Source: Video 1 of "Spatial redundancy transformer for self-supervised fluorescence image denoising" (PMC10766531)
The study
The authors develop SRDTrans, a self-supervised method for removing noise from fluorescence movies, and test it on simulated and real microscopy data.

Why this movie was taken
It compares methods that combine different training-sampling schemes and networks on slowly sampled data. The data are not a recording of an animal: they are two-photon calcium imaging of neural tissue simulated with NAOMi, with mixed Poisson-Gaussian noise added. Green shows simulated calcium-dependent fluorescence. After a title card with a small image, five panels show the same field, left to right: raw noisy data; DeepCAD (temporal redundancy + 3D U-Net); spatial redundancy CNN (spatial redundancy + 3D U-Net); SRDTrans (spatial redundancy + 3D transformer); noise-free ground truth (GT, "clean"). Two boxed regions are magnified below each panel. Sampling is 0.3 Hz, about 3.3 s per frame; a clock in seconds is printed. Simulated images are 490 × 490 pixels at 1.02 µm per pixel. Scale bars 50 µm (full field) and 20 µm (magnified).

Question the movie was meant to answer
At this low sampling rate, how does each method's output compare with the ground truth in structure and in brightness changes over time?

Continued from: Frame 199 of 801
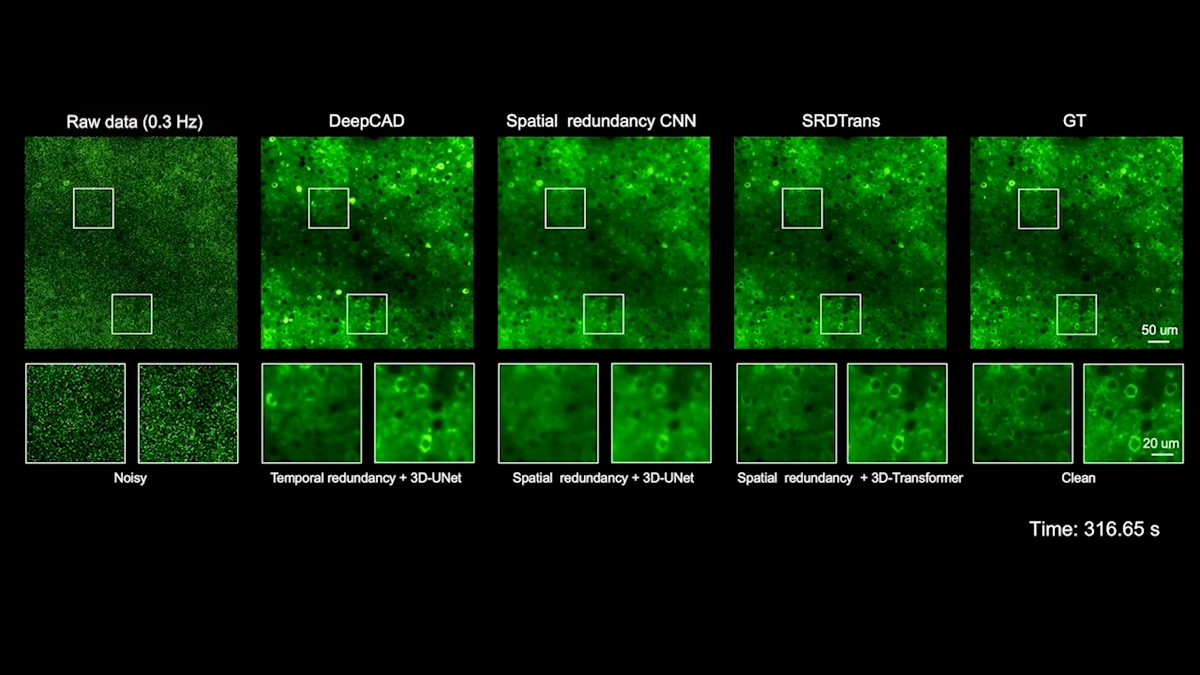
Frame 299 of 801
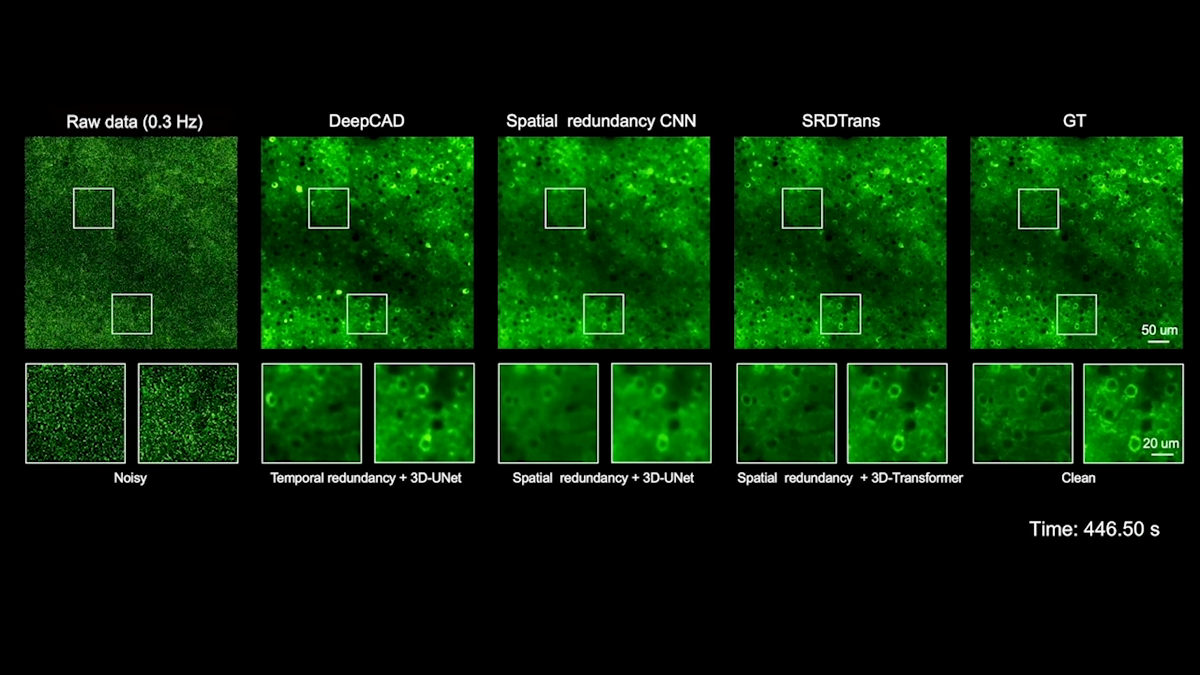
The simulated neurons keep alternating between short-lived group firing and near-silence, with membership changing each time. In the ground truth, a soma inside the upper box and the lower ring of the lower box surge by 339.24 s. Both are back to resting levels by 359.94 s, when a pair beside the lower box and several scattered somata shine instead. The tissue is quiet at 380.64 and 401.34 s, but not between: at 395.69 s a larger group flares, including two filled somata in the upper box. Another small group lights up at 422.04 s, and most somata are quiet again by 446.50 s.

At its surge the lower ring looks almost filled, then regains its dark nucleus. This supports my guess that strong cytoplasmic signal can hide the nucleus, probably through out-of-focus light or display saturation.

Both spatial-redundancy outputs recover the two surges at 339.24 s, whereas DeepCAD misses them. Conversely, DeepCAD now keeps a soma left of the upper box bright although the true cell is quiet, consistent with smearing of other events. SRDTrans still preserves resting rings that the CNN blurs.

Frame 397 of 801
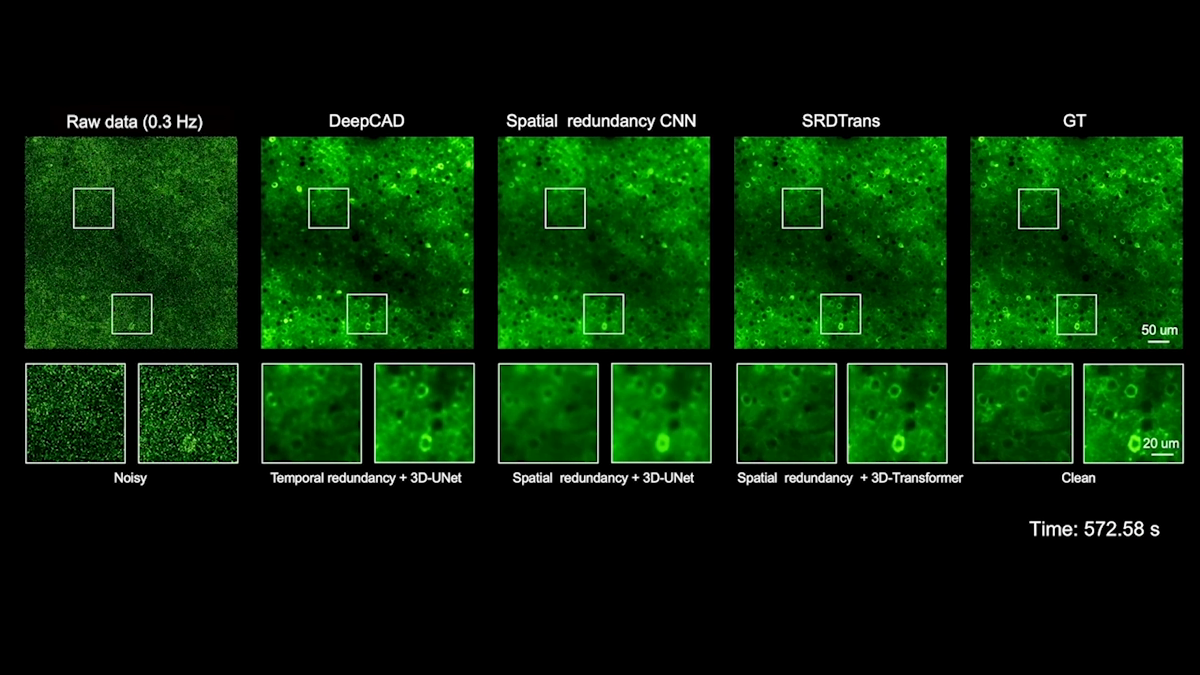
The simulated neurons continue their sparse, rotating firing, and the calcium rises clearly differ in size. In the ground truth, the soma touching the upper box is active again at 466.26 s, then a lone soma in the dim middle band at 489.78 s. The upper box's left ring surges at 509.54 s, looking filled, and is back to a faint ring by 530.24 s. At 537.77 s two other somata in that box flare and look filled. At 550.94 s yet another cell there brightens moderately, keeping its dark nucleus; by 572.58 s most cells are quiet, but the lower ring of the lower box has risen. Fewer spikes, or sampling late in the decay, could produce the smaller signals.

Both spatial-redundancy outputs recover the 509.54 s surge, which DeepCAD misses. DeepCAD instead shows the box-touching soma bright at 489.78 s, when the true cell is quiet, again suggesting temporal smearing. The spatial methods have a limit too: both follow the lower ring's rise, but at 550.94 s SRDTrans shows only about a quarter of the true increase and the CNN less, probably because a weaker signal is hard to separate from noise.

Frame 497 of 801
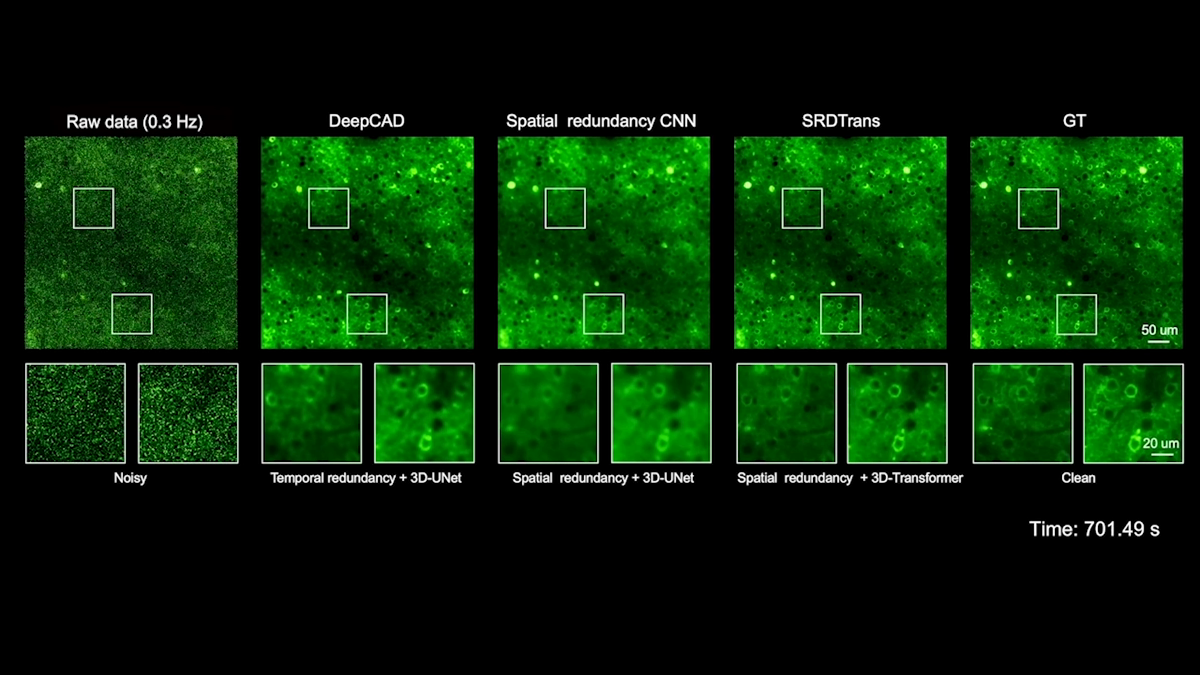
The simulated neurons keep rotating through brief activity, but some now recur. In the ground truth, the lower box's ring has faded by 593.28 s, when an upper-right soma flares. That soma is bright again at 701.49 s, after quieter intervening views. Larger groups come and go at 615.86 and 654.44 s, both including a soma left of the lower box and one at the right edge. A left-edge soma shines at 613.98, 659.15 and 701.49 s, is weaker at 679.85 s and has fallen to rest at 690.20 s, so calcium must have entered again.

Two small bodies left of the lower box, about 30 µm apart, light up together at 659.15 and 701.49 s but not at 679.85 s. They could be branches of one neuron, although separate cells could coincide.

Both spatial-redundancy outputs recover the left-edge and upper-right somata now; DeepCAD largely misses them. SRDTrans also shows the upper box's left ring clearly at 636.56 s, with its nucleus dark, but now loses a tiny bright spot near that box's left edge, probably a neurite. Fine, weak structures remain its limit.

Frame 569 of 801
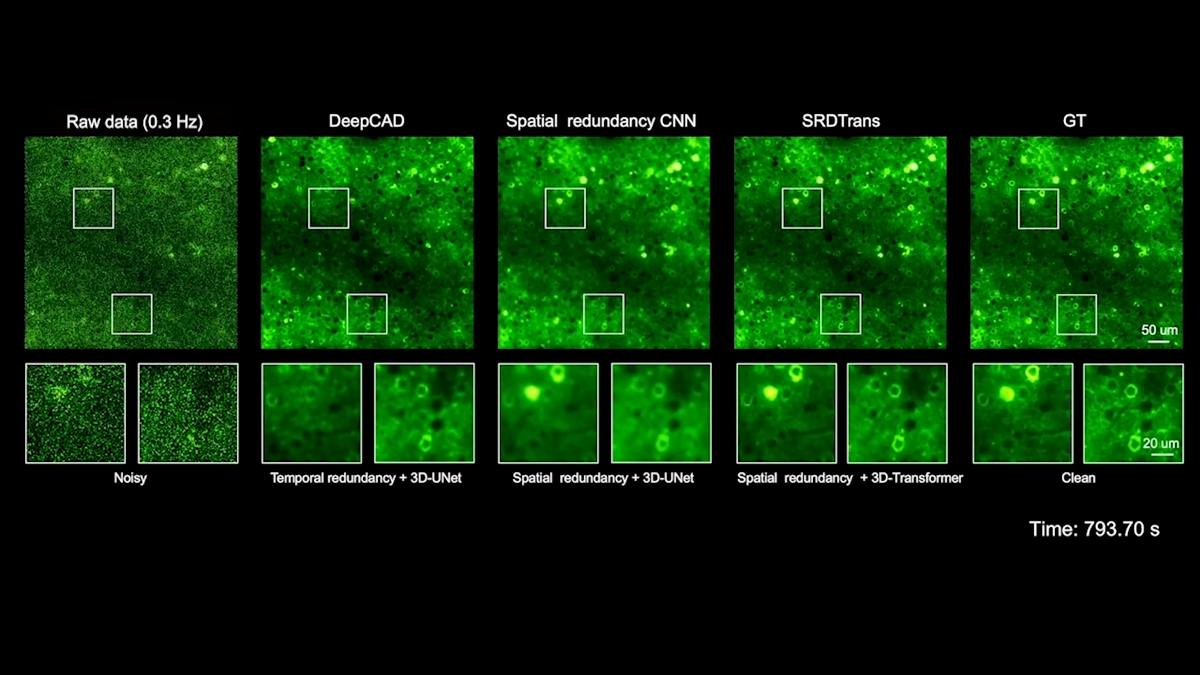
The simulated neurons pass through several small bouts of firing before a much larger group becomes active. In the ground truth, the upper box's left ring rises at 716.54 s and the lower box's lower ring at 732.54 s; each has fallen back one view later. By 793.70 s two somata inside the upper box, several at upper right and a mid-right cluster are bright together. Shared drive or chance overlap of independent firing could produce this. One soma in the box looks filled while the other keeps its dark nucleus, perhaps reflecting calcium level or optical plane.

The box-touching soma is bright at 747.59 s, quiet at 762.65 s and bright again at 778.64 s, so calcium probably entered anew. DeepCAD still shows it bright in the quiet view, bridging separate events as smearing predicts, and misses both currently active somata in the box. Both spatial-redundancy outputs recover that pair, with SRDTrans drawing the ring more sharply.

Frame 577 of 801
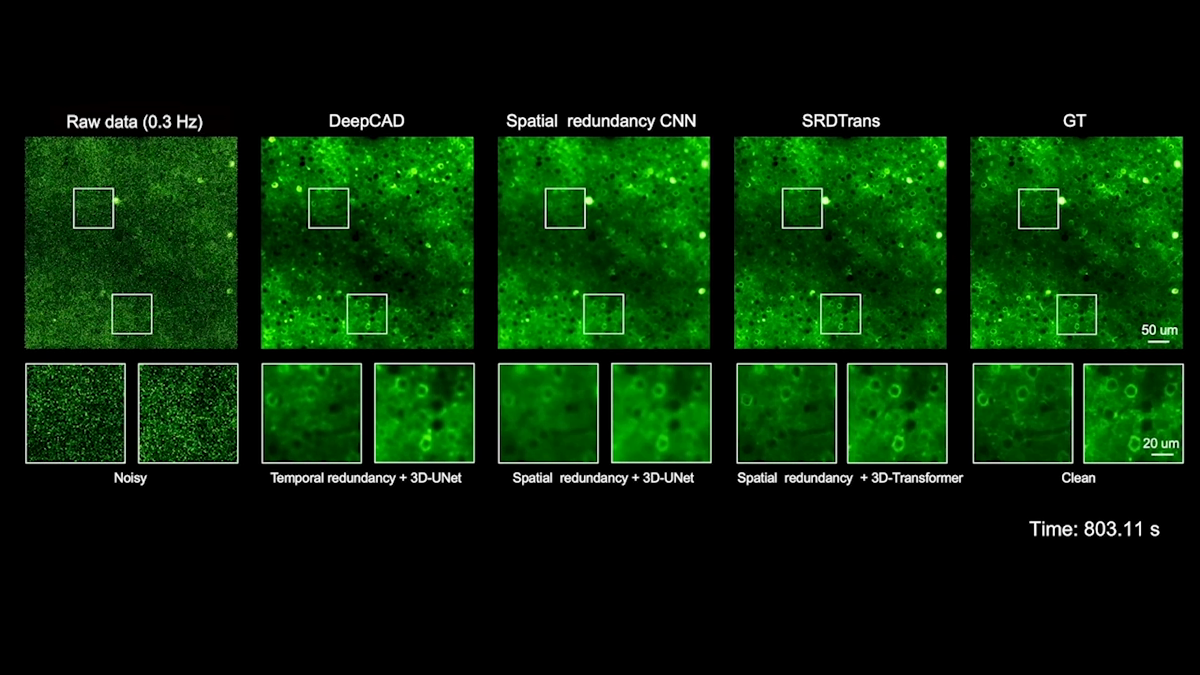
Calcium in the two ring-shaped neurons surges and clears within one short window. In the ground truth, the upper box's left ring and the lower box's lower ring are quiet at 793.70 s, bright and filled at 798.40 s, and resting rings with dark nuclei by 803.11 s. Each visible surge occupies a single sample, under about 9.4 s on the printed clock, as expected for a burst followed by calcium removal and indicator unbinding. The large group seen before has largely faded too.

Clearance is not uniform. A soma left of the lower box and one at the lower right edge brighten with the rings at 798.40 s; both are dimmer at 803.11 s but still clearly lit, perhaps because they received more spikes or fired later. Meanwhile the soma touching the upper box and two more at the right edge light up.

Both spatial-redundancy outputs follow these exchanges; DeepCAD misses both ring surges and the new bright cells. In the quiet upper box, SRDTrans retains the left ring that the CNN nearly erases, although fainter neighbouring rings weaken.

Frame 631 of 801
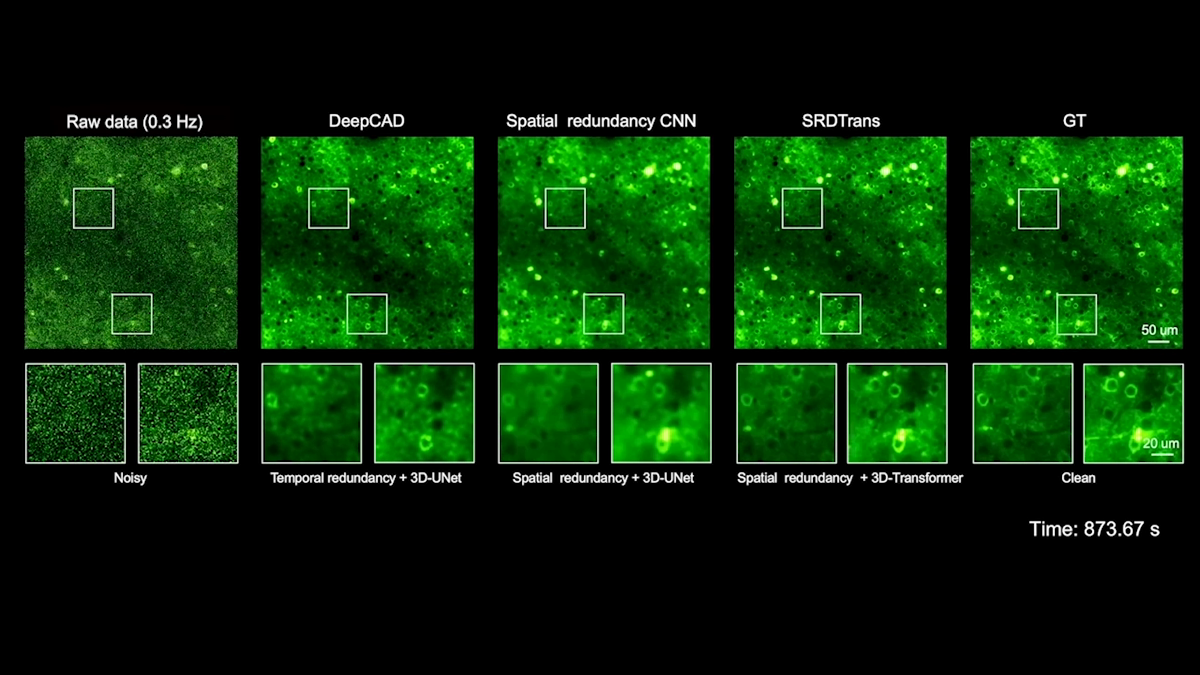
The simulated neurons pass from sparse, rotating firing through two large bursts of group activity. In the ground truth, the box-touching and right-edge somata have lost their calcium signal by 813.46 s. A soma inside the upper box surges at 828.51 s, the box-touching soma fires again at 833.21 s, and both are quiet by 840.74 s. A large group shines at 858.62 s, most cells rest at 861.44 s, and another large group is active at 873.67 s. Two small bodies left of the lower box light up then, but they lie several micrometres from the pair seen earlier, so they are probably different structures.

In the lower box, a bright patch appears against the lower ring, with a thin process running sideways from it. Calcium probably rose in a dendrite or an overlapping neuron, so the patch need not be that ring's own activity.

DeepCAD misses the patch and shows the box-touching soma bright at 851.09 and 861.44 s, when it is truly quiet, but not during its event at 833.21 s, as smearing into neighbouring samples predicts. SRDTrans keeps the ring distinct where the CNN merges it, but hardly shows the thin process.

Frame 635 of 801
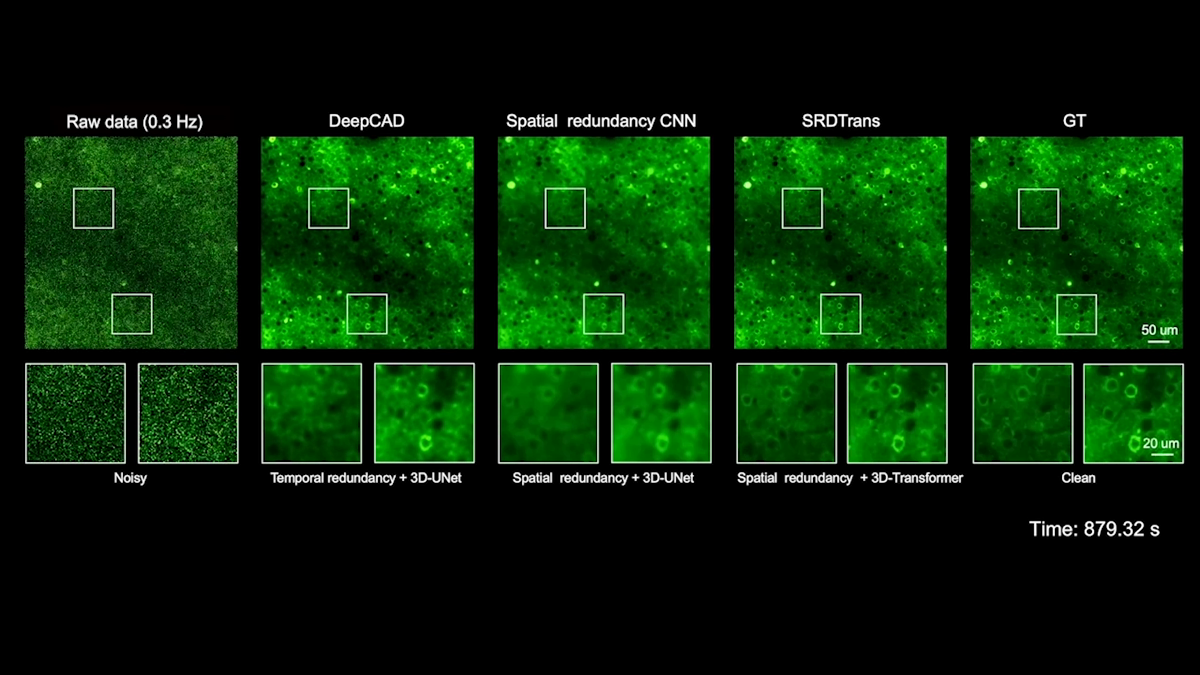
The large active group loses its calcium signal almost together, leaving a different, sparser set. In the ground truth nothing changes from 873.67 to 876.50 s because the same sample is shown twice. By 879.32 s, in the next sample, most of those somata have fallen to rest, including the two small bodies left of the lower box, while a soma near the left edge, a small body above the lower box and one at the right edge brighten. The upper body of the earlier pair left of the lower box is bright now with its partner only faint, so the two do not always rise equally. Clearance is uneven, since an upper-right cell keeps weak residual signal.

In the lower box, the bright patch and its sideways process vanish together while the lower ring remains with its nucleus dark. This supports a separate dendrite or overlapping neuron. Neuropil also dims, as expected if calcium falls in the active cells' neurites.

Both spatial-redundancy outputs follow the exchange. DeepCAD barely changes, misses the new left-edge soma and still shows the quiet box-touching soma brighter than it is. SRDTrans keeps faint resting rings in the upper box that the CNN nearly erases.

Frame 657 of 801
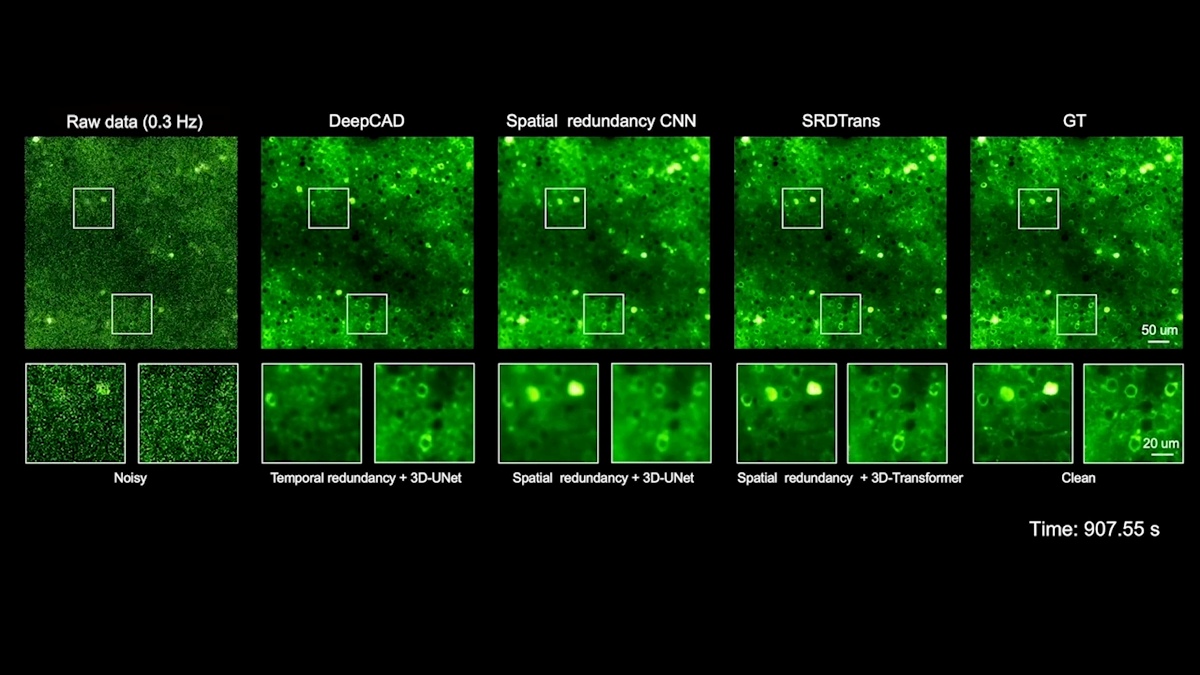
The simulated neurons take turns in small bouts of firing, fall nearly silent, then a large group becomes active. In the ground truth, the box-touching soma lights up at 886.85 s, the upper box's left ring at 892.49 s and a filled soma beside it at 897.20 s. Most cells rest at 902.84 s, yet by 907.55 s several at upper right, others at mid-right and two inside the upper box shine.

Those two cells show renewed calcium entry. One is bright at 897.20 s, quiet at 902.84 s and bright again. The other rises moderately at 886.85 s, rests, then surges and looks filled, so response size varies within a single cell, probably with spike number.

Both spatial-redundancy outputs recover this pair, which DeepCAD misses. DeepCAD instead shows the box-touching soma bright at 902.84 and 907.55 s, well after its true event, consistent with temporal smearing. SRDTrans also keeps the left resting ring clearer than the CNN.

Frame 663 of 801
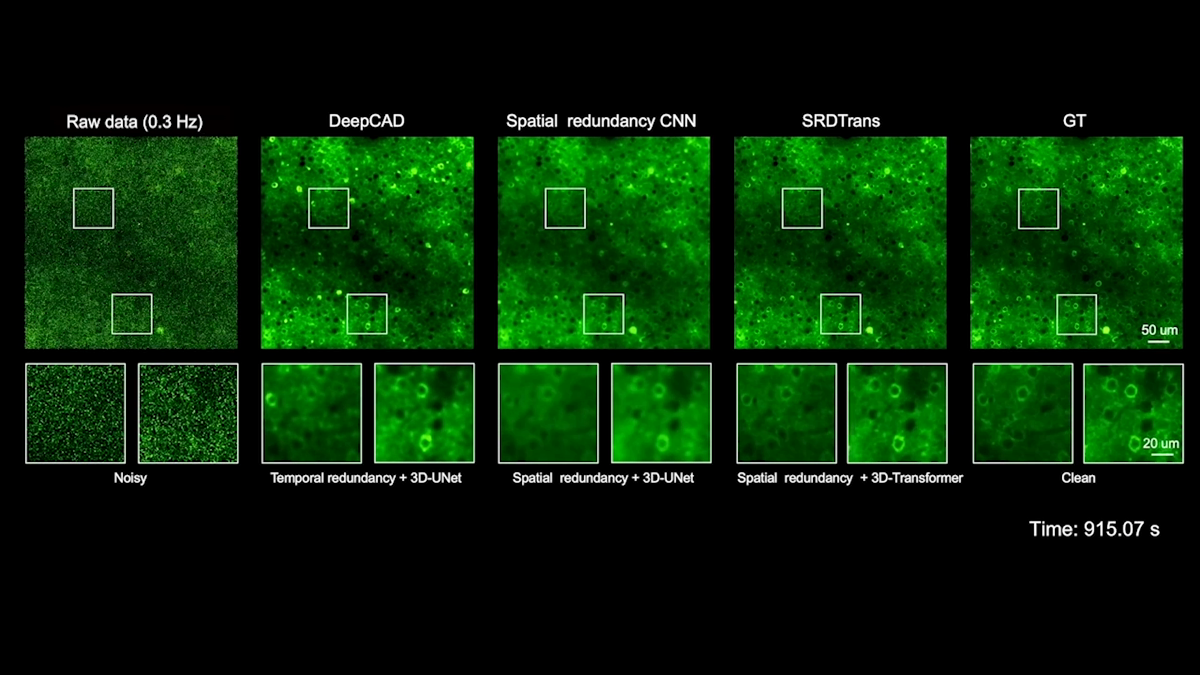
The large active group loses its calcium signal, and only single neurons fire prominently afterwards. In the ground truth, the group is unchanged from 907.55 to 910.37 s, probably one sample shown twice, but both filled somata in the upper box are at rest by 912.25 s. Clearance is uneven: the top-right corner keeps a weak residue that fades by 915.07 s. A soma just left of the upper box is bright only at 912.25 s; one beside and below the lower box then lights up at 915.07 s. Each new event is confined to one view, again consistent with brief bursts.

Both spatial-redundancy outputs follow this handover. DeepCAD misses the new soma beside the lower box, yet shows the cell left of the upper box bright before, during and after its true event, so temporal smearing probably spreads signal both backward and forward. With the upper box quiet, SRDTrans still draws a resting cytoplasmic ring that the CNN leaves as a faint blur.

